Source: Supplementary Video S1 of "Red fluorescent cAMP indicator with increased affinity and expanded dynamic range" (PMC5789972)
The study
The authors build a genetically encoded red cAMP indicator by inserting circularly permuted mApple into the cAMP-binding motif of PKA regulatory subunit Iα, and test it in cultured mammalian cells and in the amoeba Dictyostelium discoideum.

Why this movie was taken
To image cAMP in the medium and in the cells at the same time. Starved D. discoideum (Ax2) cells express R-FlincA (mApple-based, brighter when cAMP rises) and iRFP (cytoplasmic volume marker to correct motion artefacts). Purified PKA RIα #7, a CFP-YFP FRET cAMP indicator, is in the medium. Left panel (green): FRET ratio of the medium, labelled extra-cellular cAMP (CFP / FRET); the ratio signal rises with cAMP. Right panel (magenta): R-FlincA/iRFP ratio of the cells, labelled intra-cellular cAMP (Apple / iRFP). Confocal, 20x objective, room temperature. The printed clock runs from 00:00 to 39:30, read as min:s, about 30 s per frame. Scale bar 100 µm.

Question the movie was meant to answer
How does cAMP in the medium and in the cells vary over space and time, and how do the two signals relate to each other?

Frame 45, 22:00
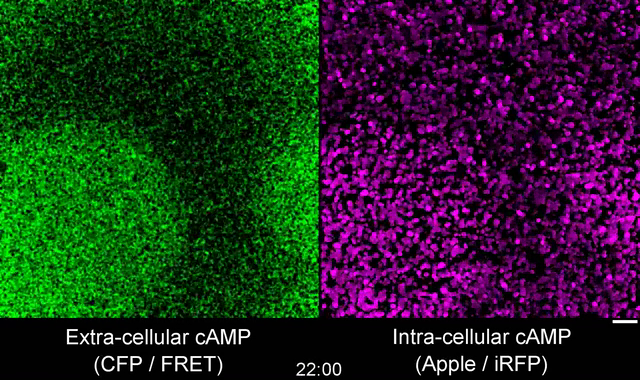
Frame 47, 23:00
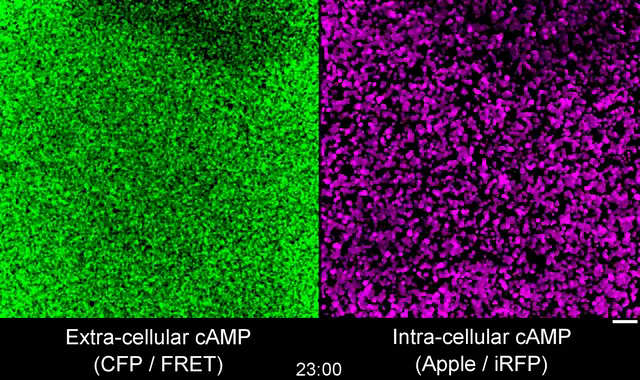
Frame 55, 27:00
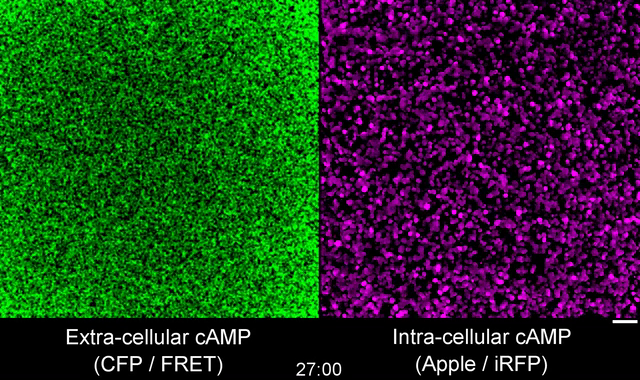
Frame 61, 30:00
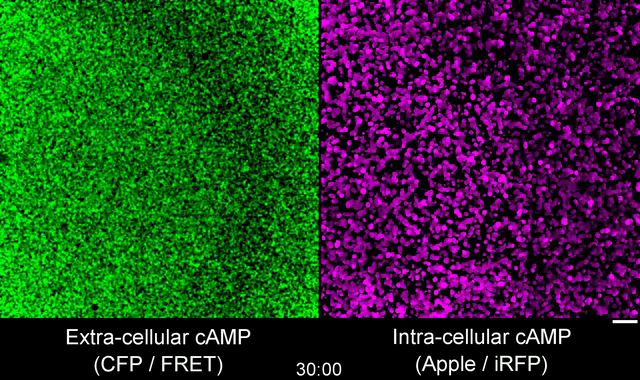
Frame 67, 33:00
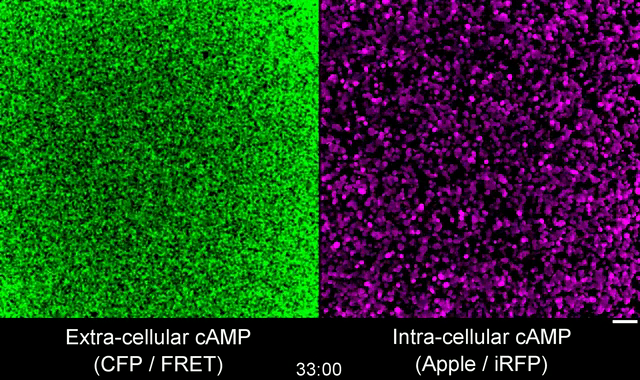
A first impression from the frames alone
Intracellular cAMP rises before the surrounding medium at the start of the fourth wave. From the notes on the full sequence: at 28:00 a group about 200 µm long brightens in R-FlincA to about three quarters of its peak while the local FRET ratio has hardly risen. By 28:30-29:00 both pools are high there. In travelling fronts the two pools rise within about 10 s of each other. Established relay biology says a relayed cell needs extracellular cAMP first. An internal lead is therefore the signature expected of self-firing pacemaker cells that fill before they export enough to register. That is inference: the group touches the border, the external background was already raised (which lowers FRET contrast), and the panels are offset by about 55 µm.

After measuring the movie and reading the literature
CAMP rises inside wave-starting amoebae before outside
Where one cAMP wave starts, a small group of amoebae fills with cAMP up to about 25 seconds (less than one movie frame) before the sensor in the surrounding fluid clearly rises, but the same lead appears at one place that was only passing the wave on, and it does not show that the starting cells fire by themselves.

The deciding test, imaging every 1-3 s or blocking relay, cannot be run on this movie, so the cause of what follows is untested.

Starved Dictyostelium cells sense cAMP outside, make more inside and secrete it. The first reader saw one group of cells brighten before the medium at the start of a wave and read it as self-firing pacemakers. The brightening is real; the pacemaker reading is not supported.

The panels are offset by a constant 54 µm. After correction, a patch about 150 x 190 µm at the left edge has reached 76-82% of its rise at 28:00, while the medium there has reached 15%, or 29% (12-47%) once its falling baseline is extrapolated. Both are near maximum by 28:30. The interpolated lead is 22-27 s, under one frame. Because that patch was chosen for its lead, I repeated the measurement on a fixed grid: 19-23 s.

Among 235 tiles over four waves, 2 reach 19 s: this patch, and a spot at lower right that was only relaying the wave, with a larger lead. So the lead does not single out initiators. It is present at 3 of 3 visible centres (9-27 s) and at 0 of 2 tested edge entries. It fades with distance in both waves that start in the field, but one wave entering from outside shows a similar trend with a lead of only 2 s. The medium to the left shows no earlier rise, though a weak one is not excluded.

Would self-firing predict this? In a standard relay model with published parameters, patches made to fire autonomously gave no lead in 3 of 3 settings. Denser patches igniting by relay alone gave a relative delay of the medium at the centre, and in one of three settings a lead of 25 s. The likely reason is that a small, barely excitable source loses cAMP by diffusion. The model is imperfect: it makes central cells respond weakly, which the movie does not show, and its travelling fronts have the medium leading by 12-16 s, where I measure about zero. Cells also answer 0.3-10 nM cAMP, below the sensor's 37 nM constant, so a hidden trigger is possible.

The paper reports collective initiation by 13 cells at the 21:00 centre and plots both pools there, but does not compare their timing or mention the 28:00 centre. Theory already expects an intracellular lead in collective oscillation. What is left as new is a small dual-pool measurement.

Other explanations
1. Self-firing pacemaker cells fill before exporting (about 15%). The needed test is whether self-firing predicts the lead. Simulated patches with receptor-independent synthesis gave no lead in 3 of 3 settings (-12 to -13 s at the centre, same as far): against the claim, though only for one strength of drive. Also against: the relayed spot leads equally; PMC10027319 finds individual pacemakers inconsistent with its data while allowing clusters. For: compact group, no visible incoming wave, full-size response in the cluster. Not excluded.

2. Sensor visibility: raised, falling medium signal hides an early rise (about 15% as main cause). Detrending raises medium at f57 from 0.15 to 0.29 and trims the lag by 4-7 s. Against: other tiles of the same wave stay near 0.

3. Noise and selection (about 5%): 2 of 235 tiles exceed 19 s and one is not a centre. Against: bootstrap CI excludes zero; the grid tile, not picked by lead, still reads 19-23 s.

4. Wave from outside the left edge or above the focal plane (about 4%): the strip shows no rise, CI up to 0.33.

5. Panel offset, frozen video, saturation (about 1%): excluded by checks. Channel acquisition order cannot make a lag at some sites only.

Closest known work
Nearest: PMC5789972 (opened), same movie: collective initiation by 13 cells at the 21:00 centre and both pools plotted there. Left as new: timing of medium against cells at the 28:00 centre and at 3 centres versus fronts.

PMC6408547 (opened): relay model where denser areas become centres without a pacemaker cell type; same mechanism; no measurement of both pools.

PMC6901517 (passages): an intracellular signal leading the extracellular one is required for collective oscillation, using Dictyostelium cytosolic cAMP data; same direction, but a general property, not of initiation sites.

PMC4938087 (passages): cytosolic responses to 0.3-10 nM external cAMP; no medium imaging in the passages read.

PMC10027319 (passages): early activations spatially variable, single pacemakers unlikely, clusters possible; intracellular reporter.

PMC6478855 (passages): cAMP waves in multicellular stages; no dual-pool timing in the passages read.

Seen only as search results: PMC8601469, PMC10865387, PMC11829771. My searches found no dual-pool timing at an initiation site; they cover open titles and abstracts only.

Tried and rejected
Panel offset as cause: corrected, lead remains. Frozen video, saturation: no. Falling baseline: reduces, does not remove. Selection by red: retested on a fixed grid sorted by red, green or both; lead shrinks to 19-23 s at the cluster and the first four tiles of that wave average only 7.5-12 s. 'Unique to centres': rejected, one relayed spot equals it. 'Signature of self-firing': rejected as a signature, the self-firing simulations give no lead and relay ones can. My earlier statement that the correlation with arrival belongs only to waves starting in the field is withdrawn: one entering wave shows it too. Single-cell order: not resolvable at 30 s per frame. A small secondary intracellular bump near f52-57, like the shoulders in Fig. 4c, was not pursued.

